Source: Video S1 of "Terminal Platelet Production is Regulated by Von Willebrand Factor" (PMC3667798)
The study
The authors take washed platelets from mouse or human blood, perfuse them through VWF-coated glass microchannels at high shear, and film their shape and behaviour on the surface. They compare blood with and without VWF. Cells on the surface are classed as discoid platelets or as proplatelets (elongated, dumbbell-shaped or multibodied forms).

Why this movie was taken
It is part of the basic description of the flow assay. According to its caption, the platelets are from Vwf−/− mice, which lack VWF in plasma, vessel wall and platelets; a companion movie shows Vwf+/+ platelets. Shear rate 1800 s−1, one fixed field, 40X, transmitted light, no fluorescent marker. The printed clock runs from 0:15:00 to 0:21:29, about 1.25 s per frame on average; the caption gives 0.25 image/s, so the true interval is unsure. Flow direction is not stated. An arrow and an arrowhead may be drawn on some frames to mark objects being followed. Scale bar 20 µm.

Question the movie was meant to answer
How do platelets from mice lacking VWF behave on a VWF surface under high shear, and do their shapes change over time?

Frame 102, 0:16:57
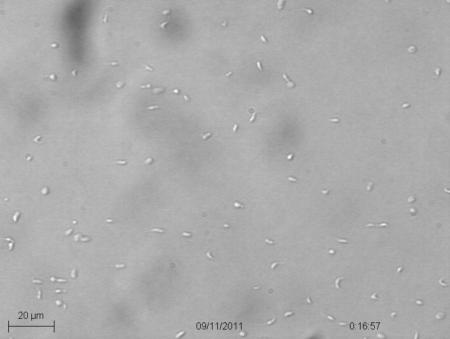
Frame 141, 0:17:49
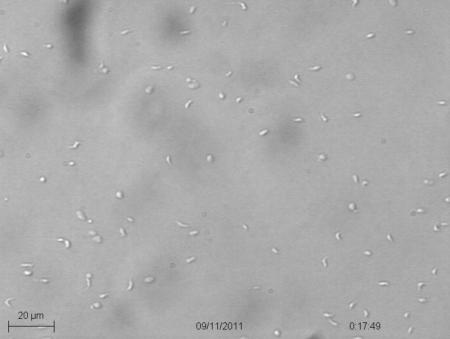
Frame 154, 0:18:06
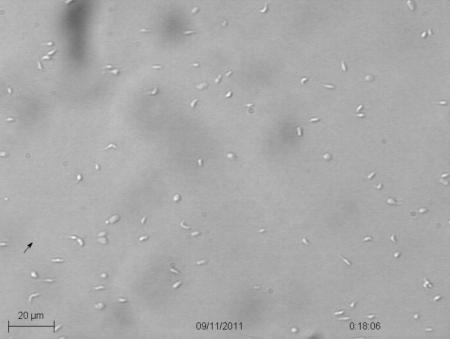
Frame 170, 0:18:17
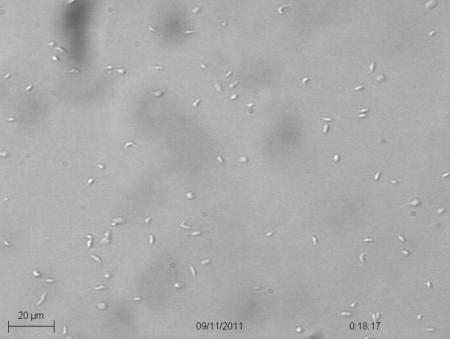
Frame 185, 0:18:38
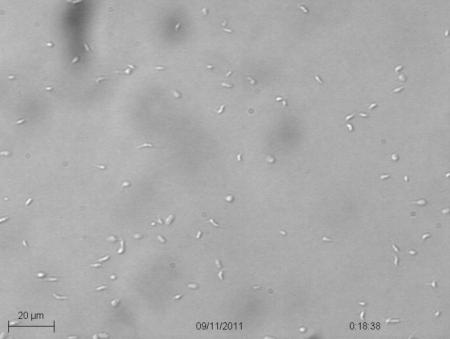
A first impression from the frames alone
A two-lobed cell keeps its hinge through about 180 µm of travel and many passing partners. Seen: the object goes from process plus body to Y contact, J, ball, S, lengthwise dumbbell and C. Rods, pale platelets and a small curved cell touch it and leave, but its own two lobes never part. Most other dumbbells in the field come apart within seconds to tens of seconds. Inference: the lobes share a membrane or cytoskeletal bridge that acts as a compliant hinge, so this is the best proplatelet-like candidate here. The unusual part is a joint that bends freely for more than four minutes under high shear without breaking or completing fission. A firmly bonded pair is not excluded.

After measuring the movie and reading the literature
Marked cell never visibly sheds its claimed platelet
One two-part platelet that the authors say releases a small platelet can be followed for about 4.6 minutes without visibly losing a part, and all six small cells around the authors' "released platelet" arrow were already separate cells ahead of it before it touched any of them.

Three limits come first. This is one cell. In 56 of 195 real frames it touches neighbours, and continuity there is read by eye. Lobe-to-lobe distance could not be measured reliably.

The cell under the authors' arrowhead enters at frames 85-91, is frozen for annotation at 92-100 and is near the right side at frame 311, 180 µm on, after 275 s by the printed clock. It draws one continuous line on a space-time plot, crossing the lines of slower platelets. Early it is a body with a thin angled process; later a hook, ball with rod, C, lengthwise dumbbell and compact figure-8. Its longest dimension varies from 4.8 to 8.5 µm and shrinks late, so it bends and condenses rather than keeping one fixed hinge. In the 139 frames where it stands alone there is no lasting gap. Six of seven contact episodes end with the partner leaving after about 5-17 frames; the seventh runs to the end.

The source caption says that its rear extension becomes a small platelet released at 20'42", and the text cites this as direct release. I counted every small cell around the release arrow: two rods, two pale platelets and two dots. Six of six were already separate and ahead of the marked cell at frame 110, before it touched any of them. The same six, and no seventh, are there at frames 246 and 255. In frames 243-247 the cell still carries its process while the nearer rod waits ahead at x=268-272; after the cell passes, the rod is still at x=271. Contrast was 1906±84 before and 1828±156 after, against about 690 for such a rod.

Measurements against this reading: area falls about 20% and contrast about 10% over the movie; automatic trackers swapped in clusters; four of the six neighbours touched the cell, so an equal exchange of pieces is not excluded.

What joins the lobes is untested. One membrane with a cytoskeletal bridge is favoured; a firmly bonded pair remains possible. The comparison with other dumbbells is weak. A bending cell in the human movie and the marked wild-type cell also persist, so nothing is shown to depend on VWF deficiency. Persistent barbell preplatelets are known (PMC7614665). What is new is narrow: this marked release is probably an overtaking. It does not show that proplatelets never divide in this assay. Original full-rate footage or two-colour mixing would settle it.

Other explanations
1. Release as the authors state. For: caption; gradual fall in area. Against: 0 added cells in the inventory, process still present at 243-247, two lobes still at 261-284. About 7%. The arrow's exact target is ambiguous, hence all near cells were counted.
2. Firmly bonded pair of platelets. For: bead-like lobes, many contact pairs in the field. Against: survives 6 contact episodes whose partners left within about 5-17 frames; thin process early. Not excluded, about 30%; cannot be tested without dye.
3. Identity swap or equal exchange of a lobe in a merged episode. For: 56 of 195 frames merged. Against: neighbour counts match before and after; bright body carries through by eye. About 10%.
4. Splice or display artefact. The freezes are annotation pauses and the clock resumes from the same time. Rejected.
5. One rolling disc seen edge-on. Fits some late C shapes, not the early angled process. About 5%.
These are not all mutually exclusive.

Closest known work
PMC3667798 (source, opened): same cell and movie; describes travel and claims release. S2/S3 captions describe the same kind of condensing and folding. New here: the cell-by-cell inventory that finds no released piece.
PMC7614665 (CRLF3, opened at passages): circulating barbell preplatelets, fission regulated through microtubule stability, 'hyper-stable' in Crlf3-/-. Same idea of a persistent barbell; differs in genotype and, in the passages read, no tracking on VWF under shear.
Schwertz (ref 16) and Thon (refs 14, 15) are known only through the source's citations; searches did not return them and they were not opened.
PMC5527092 and PMC4503960 (abstract openings only): bulk platelet translocation on VWF.

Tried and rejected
Overlap tracking drifted onto neighbours. Backward Hungarian tracking swapped identities in clusters, including one trace from a dot onto the marked cell's path; treated as a swap because the dot is seen separately ahead of the cell at 101-246. Neck-threshold split was unreliable as lobe distance. Survival ranking of elongated cells is confounded by segmentation splits and differing movie contrast. Waypoint-guided rod tracks were kept only for frames in which the rod is separate. A vanished-gap test with dye or full-rate footage cannot be run here.

